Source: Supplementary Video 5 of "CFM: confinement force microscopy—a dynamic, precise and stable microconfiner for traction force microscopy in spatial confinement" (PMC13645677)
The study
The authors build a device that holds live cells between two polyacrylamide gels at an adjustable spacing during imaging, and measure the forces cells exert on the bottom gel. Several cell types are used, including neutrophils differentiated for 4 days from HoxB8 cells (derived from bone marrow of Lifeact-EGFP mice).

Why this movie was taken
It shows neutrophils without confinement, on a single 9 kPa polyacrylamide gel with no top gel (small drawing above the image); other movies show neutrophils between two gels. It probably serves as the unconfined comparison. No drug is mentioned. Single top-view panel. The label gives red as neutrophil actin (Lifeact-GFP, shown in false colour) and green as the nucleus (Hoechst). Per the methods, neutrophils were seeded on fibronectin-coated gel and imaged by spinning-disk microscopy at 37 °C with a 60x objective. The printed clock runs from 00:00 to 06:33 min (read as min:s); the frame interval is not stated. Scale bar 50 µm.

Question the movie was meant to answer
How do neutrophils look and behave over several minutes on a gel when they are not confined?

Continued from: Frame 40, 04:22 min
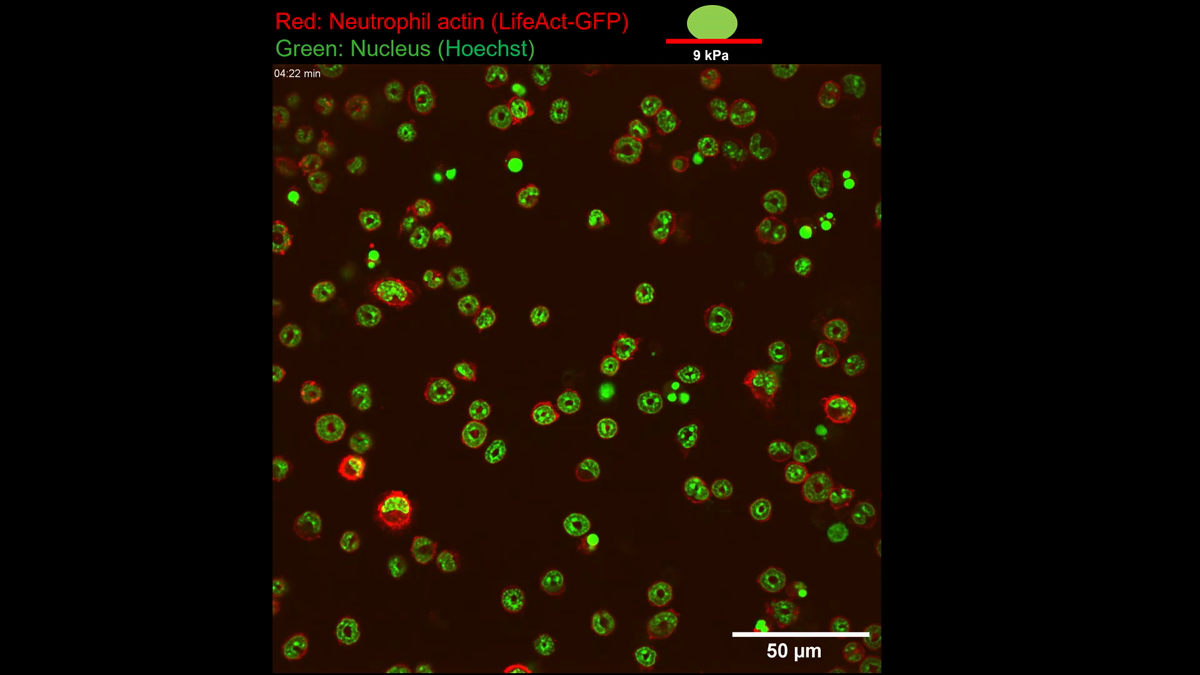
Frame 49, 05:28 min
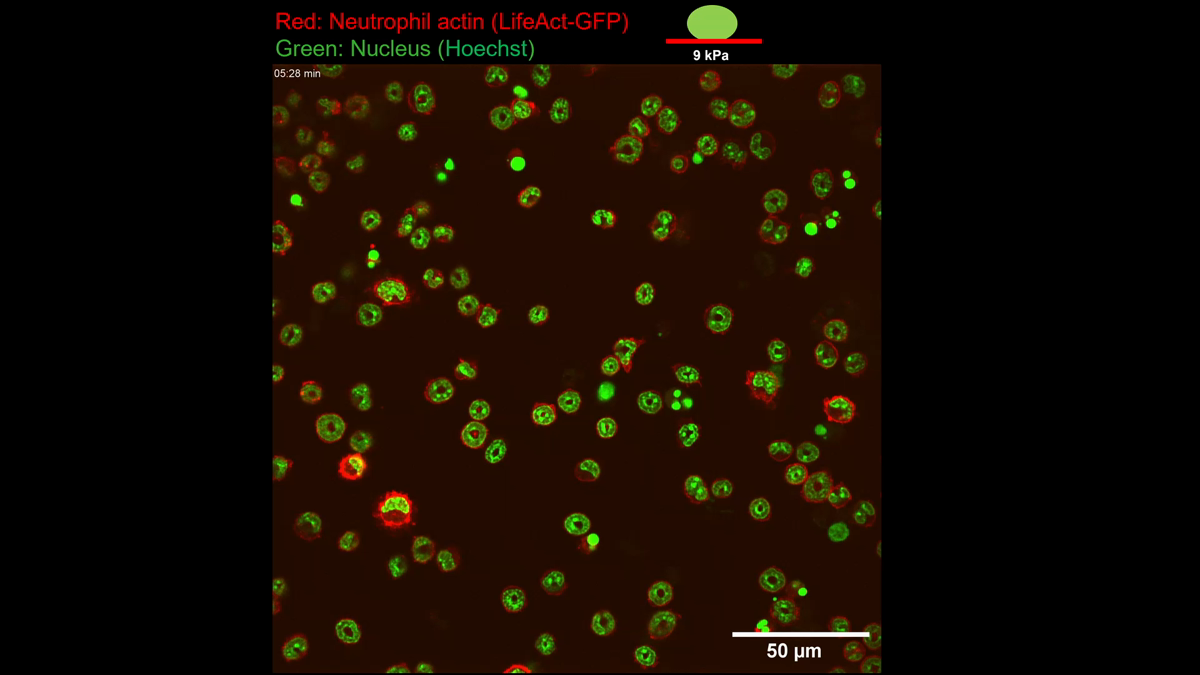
One neutrophil now appears to creep in steps. An isolated cell with a lobed nucleus sends a spiky, Lifeact-rich protrusion to one side by 04:55, its nuclear lobes spreading that way, then rounds up by 05:28 about 2.5 µm further along, in two similar steps of a little over 1 µm with Lifeact still on the leading side. The sequence fits a front gripping briefly before contraction draws the body in. Passive rolling remains possible, since presumed apoptotic bodies again shift by similar distances.

The cell against a round neighbour turns its ring of short spikes into a pointed protrusion by 04:55, and this lasts to 05:28. A second point then marks the opposite end, with the nucleus stretched between them, yet the body hardly advances, as expected if two fronts compete. An upper-left cell also keeps a Lifeact-rich side lobe through both time points, while another trades its sideways elongation for an upright spike. The cell ruffling away from its ring-nucleus neighbour keeps its front on the free side throughout. Fronts therefore vary in lifetime, and travel is slow: about 2 µm per minute in the creeping cell.

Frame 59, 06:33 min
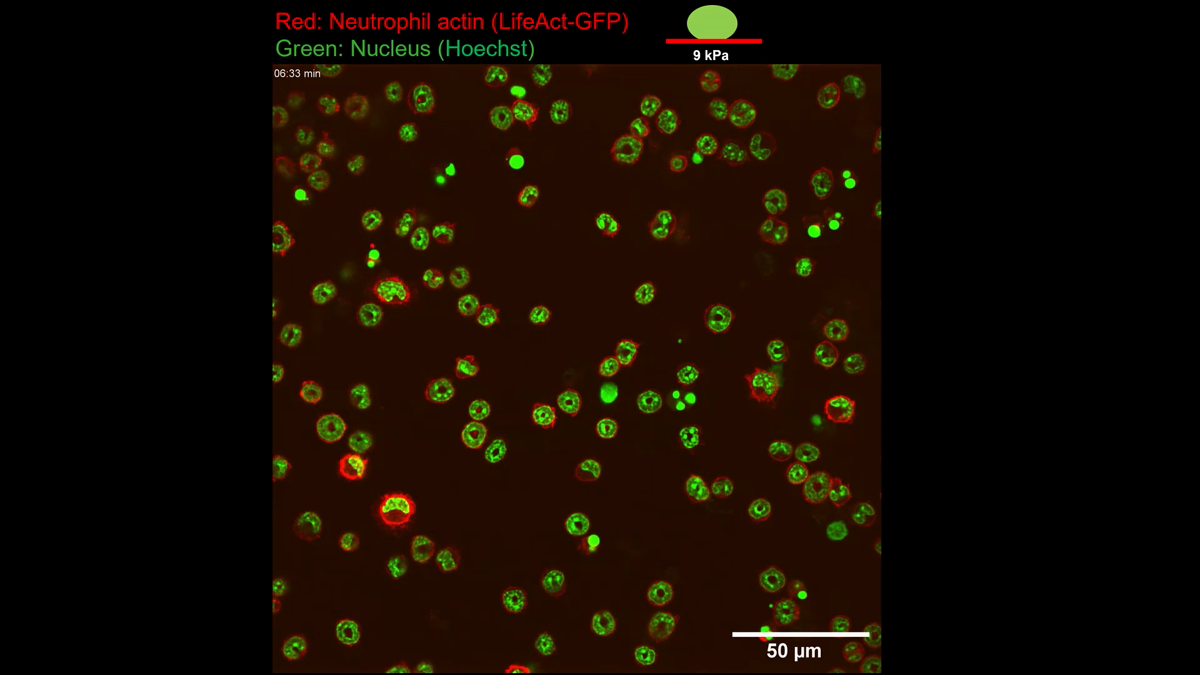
Most neutrophils end the movie where they began, but a few have moved about half a body length. The isolated lobed-nucleus cell goes on creeping: it shows a small Lifeact-rich ruffle on its lower side at 06:00, and its body lies about 2.5 µm that way by 06:33, having bent its course by turning the front. This supports brief, productive grip, though apoptotic bodies still shift about 2 µm. A cell with a lobed nucleus pressed against a large ring-nucleus cell slides a further 2 µm or so around it, while its neighbour hardly moves.

The cell touching a round neighbour loses its lower point and most of the other by 06:00, and at 06:33 it is compact with only short spikes, its nucleus no longer drawn out. So its two competing fronts ended in retraction rather than one winning. The upper-left cell's side lobe contracts to a compact Lifeact-rich patch at 06:00 and a smaller one at 06:33, still on the same side. A strongly Lifeact-positive cell exchanges its spikes for a smoother, actin-rich rim, and another broadens its upright spike into a blunt lobe.

Actin assembly thus works with only slow, local movement. Weak traction, unstable polarity or no guiding signal could each explain this; deciding would need force measurements and the confined cells.

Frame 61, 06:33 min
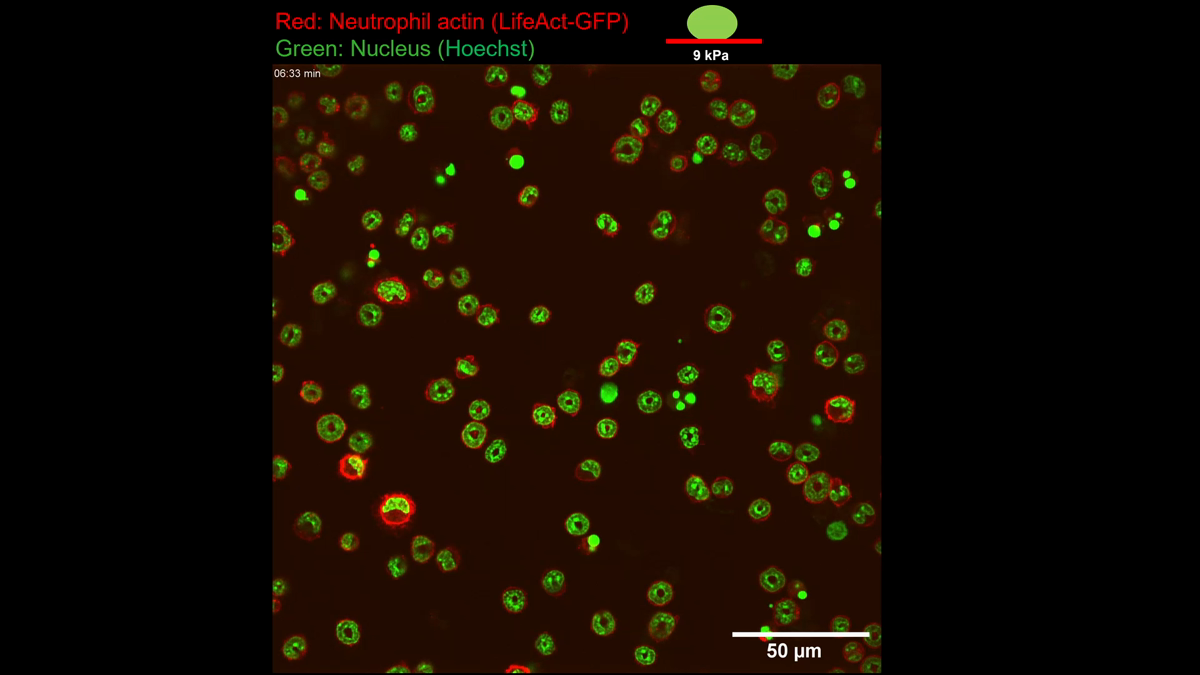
The neutrophils show no change here because no time has passed: the clock still reads 06:33, and every Lifeact-rich edge, nucleus and presumed apoptotic body matches the previous frame. This is the last image repeated. The stillness therefore says nothing about the cells having settled, since active cells reshaped their protrusions within every earlier 33 s interval.

The conclusion stands: on one fibronectin-coated gel, a subset of these cells keeps assembling and withdrawing actin protrusions, most stay round and in place, and a few creep or slide around a neighbour by several micrometres. Whether the missing ingredient for faster migration is grip, stable polarity or a guiding signal remains open.

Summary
On a single 9 kPa fibronectin-coated gel, these neutrophils keep building and withdrawing actin protrusions but rarely turn them into travel. Most stay round from 00:00 to 06:33, with Lifeact in a thin, even cortex around ring-shaped or lobed nuclei, which suggests that cortical tension dominates; about two-thirds of tracked live nuclei end less than 1 µm from where they began. A responsive subset breaks symmetry repeatedly. One cell touching a round neighbour raises a spike at 01:38, splits it into two points by 03:16, bears short spikes all round at 04:22, has two opposing points at 05:28 and is compact at 06:33. Front lifetimes range from under 33 s to several minutes: a large ring-nucleus cell keeps a Lifeact-rich cap on one side from 01:05, which flattens to a smooth rim, and an upper-left cell carries actin on one side from 00:00 to about 03:16. Nuclei often change outline with their cells.

A few cells move about 5–6 µm. An isolated lobed-nucleus cell does so mostly after 04:22, behind a Lifeact-rich edge; another travels mainly before 02:11 as its nucleus opens into a ring; two others shift around ring-nucleus neighbours that stay put. Local actin assembly therefore restarts readily, probably from shifting Rac activity, and only in some cells does one side stay favoured. Adhesion, polarity and guidance could each be limiting.

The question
Unconfined neutrophils are mostly round and nearly stationary, with an active minority that ruffles, spikes and sometimes creeps. The movie answers this clearly for shape and short-term behaviour: 00:00, 01:38, 03:16, 04:22 and 06:33 show most cells keeping their places while protrusions change. It answers only partly for migration, because steps of 1–3 µm (04:22–06:33) resemble passive shifts, and six and a half minutes could miss slow or rare crawling. It does not show why the cells stay put. In the paper's two-gel movie with a 4.2 µm gap, neutrophils are flatter with broad fronts and have largely exchanged places within about three minutes, whereas at 3.6 µm many elongate yet stay near their starting points. Confinement probably helps them move, but density, gels and stain differ, so this is not a matched test.

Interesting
1. Condensed, presumed apoptotic bodies drift up to about 10 µm in different directions by 06:33, though some stay within 1 µm, while round live cells typically shift about 0.6 µm. Live cells may therefore be anchored despite not spreading, which makes poor adhesion alone a weaker explanation. The drift is clear, the meaning uncertain. Test: annexin V, fiducial beads, gentle flow and integrin blockade.

2. Two cells move around a ring-nucleus neighbour. One swings about 3 µm between 00:00 and 00:32 and about 6 µm in all; the other usually keeps its Lifeact-rich front on the free side and regrows it there after a collapse at 03:49. A neighbour's surface may give grip, or contact may bias polarity; the cell that switched fronts beside its own neighbour argues against a simple rule. Moderately sure of the movement, unsure of cause. Test: compare isolated and touching cells, with integrin blockade and traction maps.

3. Two strongly Lifeact-positive cells, one with a kidney-shaped nucleus, go from spiky at 00:00 to smoother edges, one by about 01:38 and the other gradually by 06:33. They could be settling after seeding, responding to light, or be less mature or monocyte-like cells. Moderately sure of the change, unsure of cause. Test: Ly6G and F4/80 staining, varied light dose and time after seeding.

